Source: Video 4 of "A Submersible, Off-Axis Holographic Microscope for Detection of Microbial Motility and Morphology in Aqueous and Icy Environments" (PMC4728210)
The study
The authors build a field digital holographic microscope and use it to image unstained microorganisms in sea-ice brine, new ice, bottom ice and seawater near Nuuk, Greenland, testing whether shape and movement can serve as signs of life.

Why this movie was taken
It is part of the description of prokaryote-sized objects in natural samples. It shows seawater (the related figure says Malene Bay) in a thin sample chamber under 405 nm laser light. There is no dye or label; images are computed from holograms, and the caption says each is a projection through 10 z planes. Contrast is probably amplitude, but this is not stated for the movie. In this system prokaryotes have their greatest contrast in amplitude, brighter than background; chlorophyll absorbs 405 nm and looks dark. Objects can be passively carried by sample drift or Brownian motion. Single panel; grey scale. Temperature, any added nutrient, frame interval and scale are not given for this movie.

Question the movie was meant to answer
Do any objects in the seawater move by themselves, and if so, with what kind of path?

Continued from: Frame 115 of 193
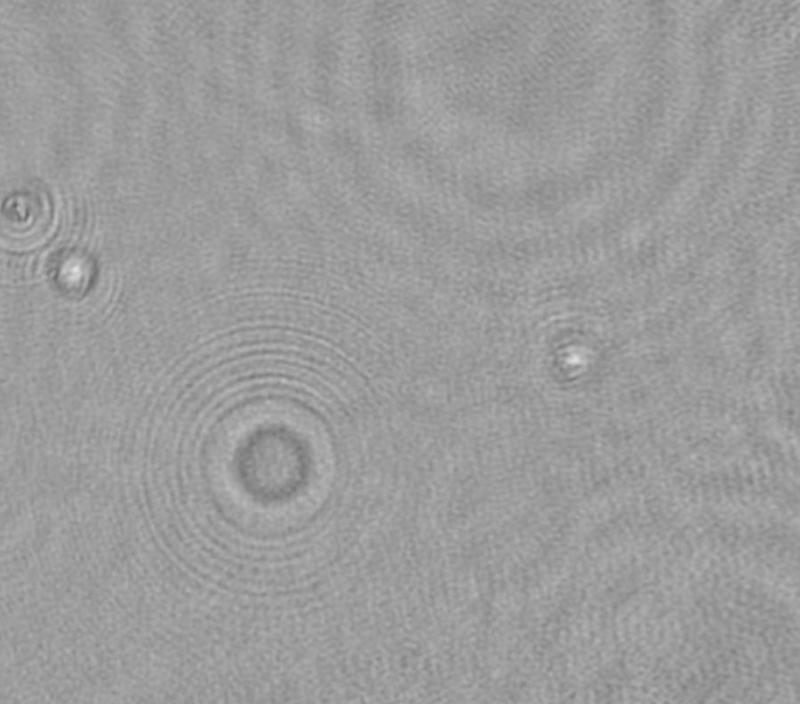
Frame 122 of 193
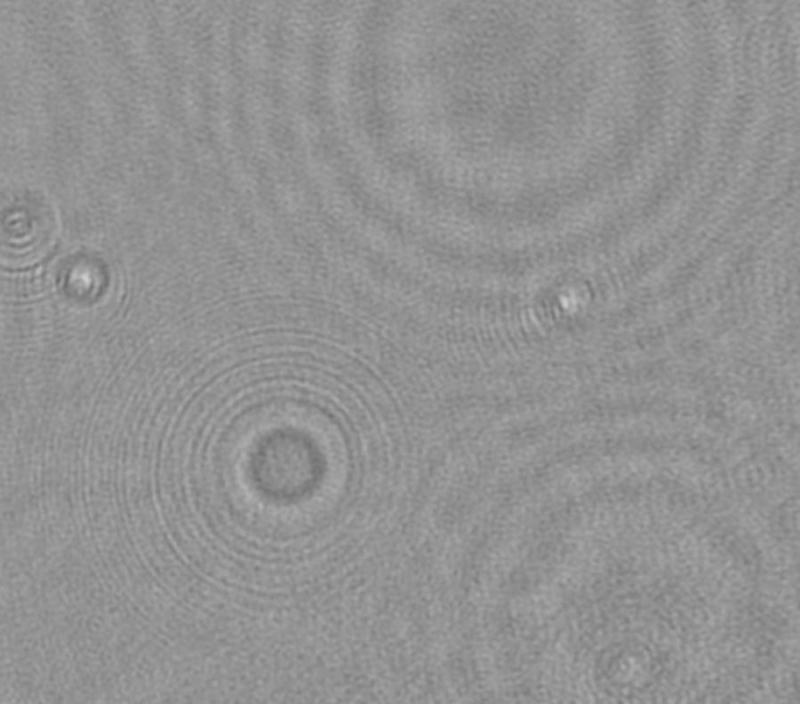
The swimmer makes a seventh reorientation, again a sharp turn. Its heading, along and across the drift up to frame 115, swings through roughly 90 degrees between frames 115 and 118; it then travels across the drift and slightly against it. The first ring keeps its usual pace and course, so the turn is the cell's own. It takes about as few frames as the earlier sharp turns, and a sharp turn after a reversal is what a reverse-and-flick swimmer should make. The swimmer now gains only about four times the ring's distance, partly because of the turn, but the new run is also slower; weaker thrust or tilt in depth could explain that.

The large, faint ring, dim and partly outside the field at the start, moves back in several times faster than the drift and against it. It is probably the same second swimmer after another near-reversal, though its continuity while dim is inferred. A faint small fringed object enters at the edge beneath it by frame 119.

The dark-centred object shifts steadily across the drift, unlike its neighbour. Slow motility or settling now looks likelier than rotation alone.

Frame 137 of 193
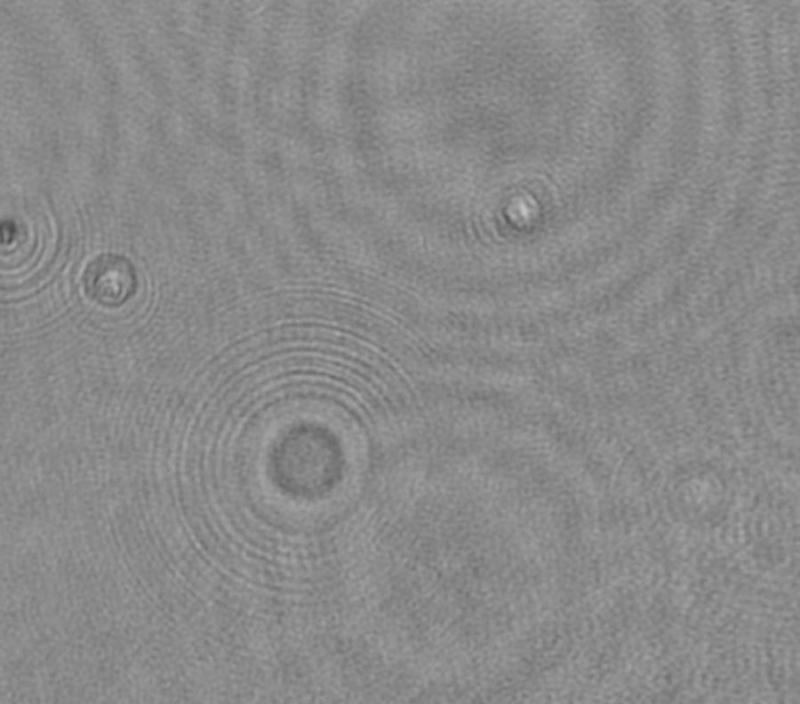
The swimmer holds its post-turn course in one long run without a sharp turn. It crosses the drift and heads slightly against it, covering about five times the first ring's distance, so propulsion, probably flagellar, continues at a modest net speed. With no new turn, the reverse-and-flick case is unchanged.

A faint small object with a brightening and fading core is probably another motile cell. It travels almost twice as far as the swimmer on a heading about 50 degrees different. Both slow markedly around frames 129–135 and then recover, while the large, faint ring and the passive objects keep their pace. Uneven frame timing therefore does not explain the slow stretch; tilt in depth or weaker thrust could, and their coincidence may be chance.

The large, faint ring moves in toward the first ring, quickly and against the drift, strengthening its case as a swimmer. Different flow layers would have to run in several directions to explain all three.

The dark-centred object now creeps against the drift as well as across it, so weak motility fits somewhat better than settling. Its darker core could be chlorophyll or a focus change.

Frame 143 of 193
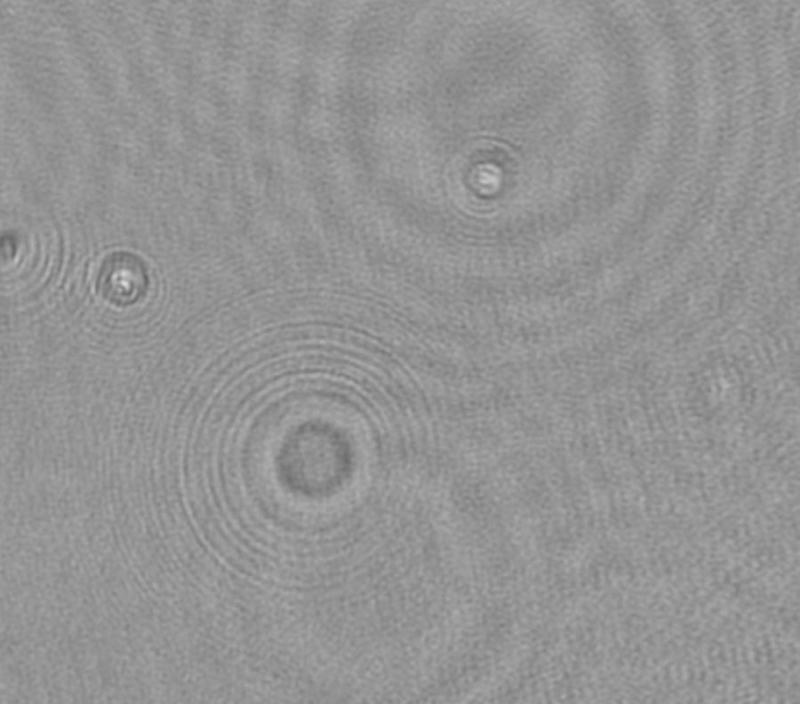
The swimmer stays on the run that followed its seventh reorientation, still without a reversal. It covers about five times the first ring's distance, now heading about as much against the drift as across it, so its motor, probably flagellar, still delivers modest thrust. Any curve in its path is too gentle to count as a turn and adds nothing to the reverse-and-flick case.

The faint small object, probably a second swimmer of the same small kind, goes more than twice as far as the swimmer on a nearly straight path about 60 degrees away. Neither cell pauses: frame 141 repeats frame 140, which explains their short advance there.

The large, faint ring keeps moving against the drift beneath the first ring, though its outline is poorly defined. The first ring's course is unchanged, so they probably only overlap in projection.

The dark-centred object moves almost purely across the drift while its neighbour follows it. This still allows weak motility but no longer favours it over settling.

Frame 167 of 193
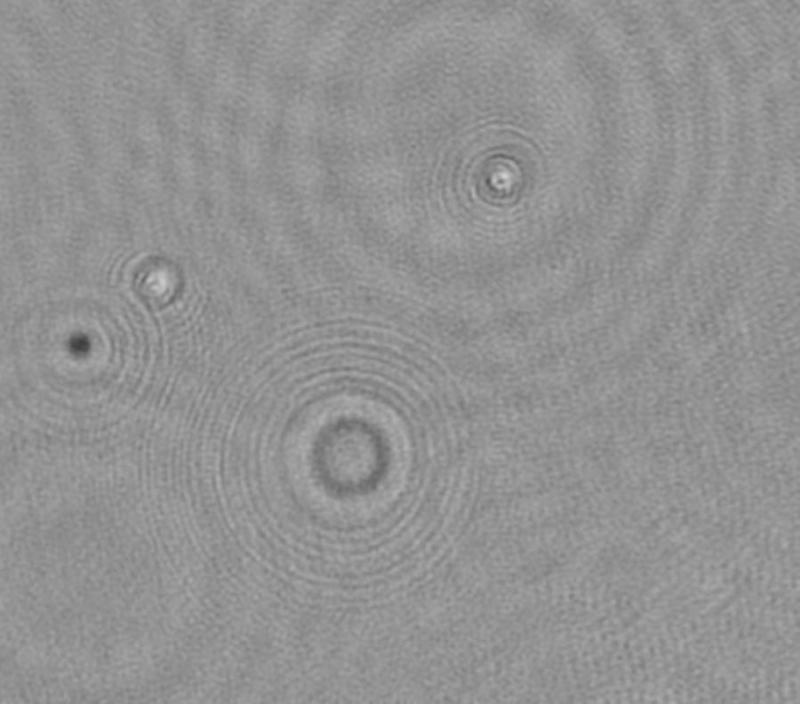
The swimmer makes its eighth reorientation, a near-complete reversal. Its path first bends gently until it runs mostly against the drift; it slows after frame 147, turns between frames 151 and 155, then almost retraces its path with the drift. The first ring and compact bright object creep on unchanged, so the reversal is the cell's own. After a sharp turn, a reverse-and-flick bacterium should next reverse, and it does, so the alternation of sharp turn and near-reversal now spans all eight events. Probably its flagellar motor switched rotation.

The faint small cell swims straight out of view, faster than the swimmer. The large, faint ring passes the first ring, still moving against the drift.

The dark-centred object now covers over three times its neighbour's distance, crossing the drift and outrunning it, where it earlier crept against it. Steady settling would not change heading like this, so slow swimming again looks likelier. Its compact dark core fits a small chlorophyll-bearing alga, though focus or opaque debris could mimic that.

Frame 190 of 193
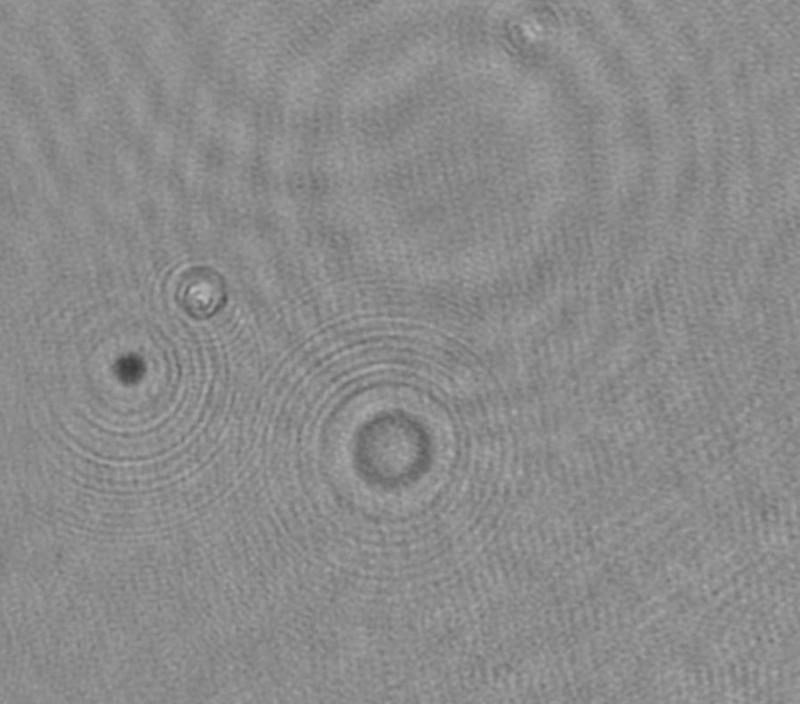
The swimmer reorients a ninth time, a sharp turn that again follows a near-reversal. It slows while travelling with the drift, bends by about 45 degrees around frame 170, then turns sharply by roughly 90 degrees around frame 178. It leaves across the drift and partly against it, about twice as fast as in the slow stretch just before. The first ring and compact bright object creep on unchanged, so the cell turned itself. This fits a reverse-and-flick bacterium, probably with a polar flagellum; the earlier bend is no flick and may be rotation by Brownian motion or steering out of the image plane. The speed gain could reflect faster forward swimming or less travel in depth. The core fades and loses its dark rim, suggesting that depth changed.

The dark-centred object weakens my swimming reading: after frame 171 it largely keeps pace with its bright neighbour, gaining slightly only at the end. Its core broadens, then tightens and darkens again, so it may be shifting in depth; passive transport is again plausible, and its darkness cannot be assigned to chlorophyll.

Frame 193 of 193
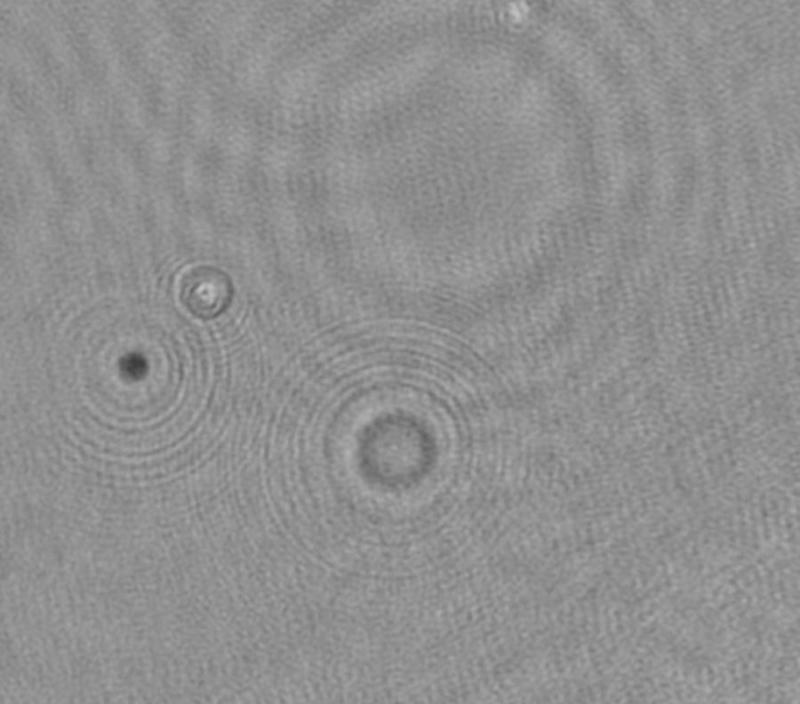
The swimmer leaves the movie still under way, on the run that followed its ninth reorientation. It travels nearly straight across the drift and partly against it until it reaches the edge of the field, covering about five times the distance of the first ring with no stall or new turn. A flagellar motor, still unseen, is probably delivering steady thrust. The cell's core tightens and brightens, so it may be nearing a reconstructed plane, although its fringes are now cut off by the edge.

The first ring, compact bright object and dark-centred object all creep the same way at similar speeds. This agrees with passive transport; the dark object's slight sideways shift is too small to show motility.

The movie therefore shows one convincing in-focus swimmer, whose straight runs are broken by sharp turns and near-reversals in strict alternation. That path fits a reverse-and-flick bacterium but does not prove it, and chemotaxis remains untested. The large, faint ring is a second convincing mover that turned almost only by near-reversals, and at least two fainter objects probably swam too.

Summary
Unstained marine microbes share this seawater with passively carried objects. Flagellated bacteria move by turning ion-driven motors, and motor reversals or flagellar flicks redirect them. Through all 193 frames, the first ring creeps one way, and the compact bright object does the same after it enters (by frame 65); these give the drift reference. One prokaryote-like bright object repeatedly outruns, crosses and opposes that drift. Its straight runs are broken by nine reorientations: sharp turns of about 70–110 degrees around frames 17, 49, 94, 116 and 178, alternating with near-reversals of about 165–175 degrees around 27, 70, 106 and 153. Gentler bends occur before the eighth and ninth. It reaches the edge still moving at frame 193. A large, faint, far-out-of-focus ring swims too, running back and forth with near-reversals from about frame 28 until it leaves near frame 172. A faint small object enters by frame 119 and leaves near frame 165. Motors switching rotation probably cause the turns, but no flagellum is resolved, and small protists remain possible.

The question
Yes, clearly for two objects: their runs and turns are their own while the passive objects keep steady courses. For the bright swimmer, frames 1–32 show a run, a sharp turn and a near-reversal; frames 65–81 show travel against the drift and a return; frames 155–193 show a reversed run and another turn. Its path is a series of nearly straight runs with abrupt reorientations, not Brownian jitter. The large, faint ring follows straight runs that fold back on themselves. The faint small object (frames 119–165) and the broad faint ring near the second ring, which turns several times in frames 15–105, are probably motile; the second ring and the dark-centred object remain uncertain. Angles are projected, frames are unevenly timed (some repeat, and frame 20 is misplaced), and without scale or frame interval true speeds cannot be given.

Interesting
1. The swimmer's sharp turns and near-reversals alternate without exception over nine events, suggesting a polar flagellum with reverse-and-flick motility, as in *Vibrio alginolyticus*, whose flicks average about 90 degrees [PMC4640873]. Confidence is fairly high for the pattern, lower for the mechanism, because this is one cell seen in projection. Three-dimensional tracking of many cells, with flagellar staining, would test it.

2. The large, faint ring turns about eight times, each time by roughly 150–180 degrees and with no obvious flick, as in run-reverse swimming reported for marine bacteria [PMC12173485]. Two motility patterns may therefore coexist in this water. Confidence is moderate: the object is far from focus and partly outside the field near frames 22–28 and 104–114. Refocusing the holograms at its depth would show its size and shape.

3. The dark-centred object edges back against the drift (about frames 110–140), crosses it quickly (about 144–171), then largely matches its neighbour's pace. It could be a slowly swimming chlorophyll-bearing alga, but settling, depth-dependent flow or opaque debris could explain it; confidence is low. Chlorophyll autofluorescence, depth tracking and a killed control would separate these.

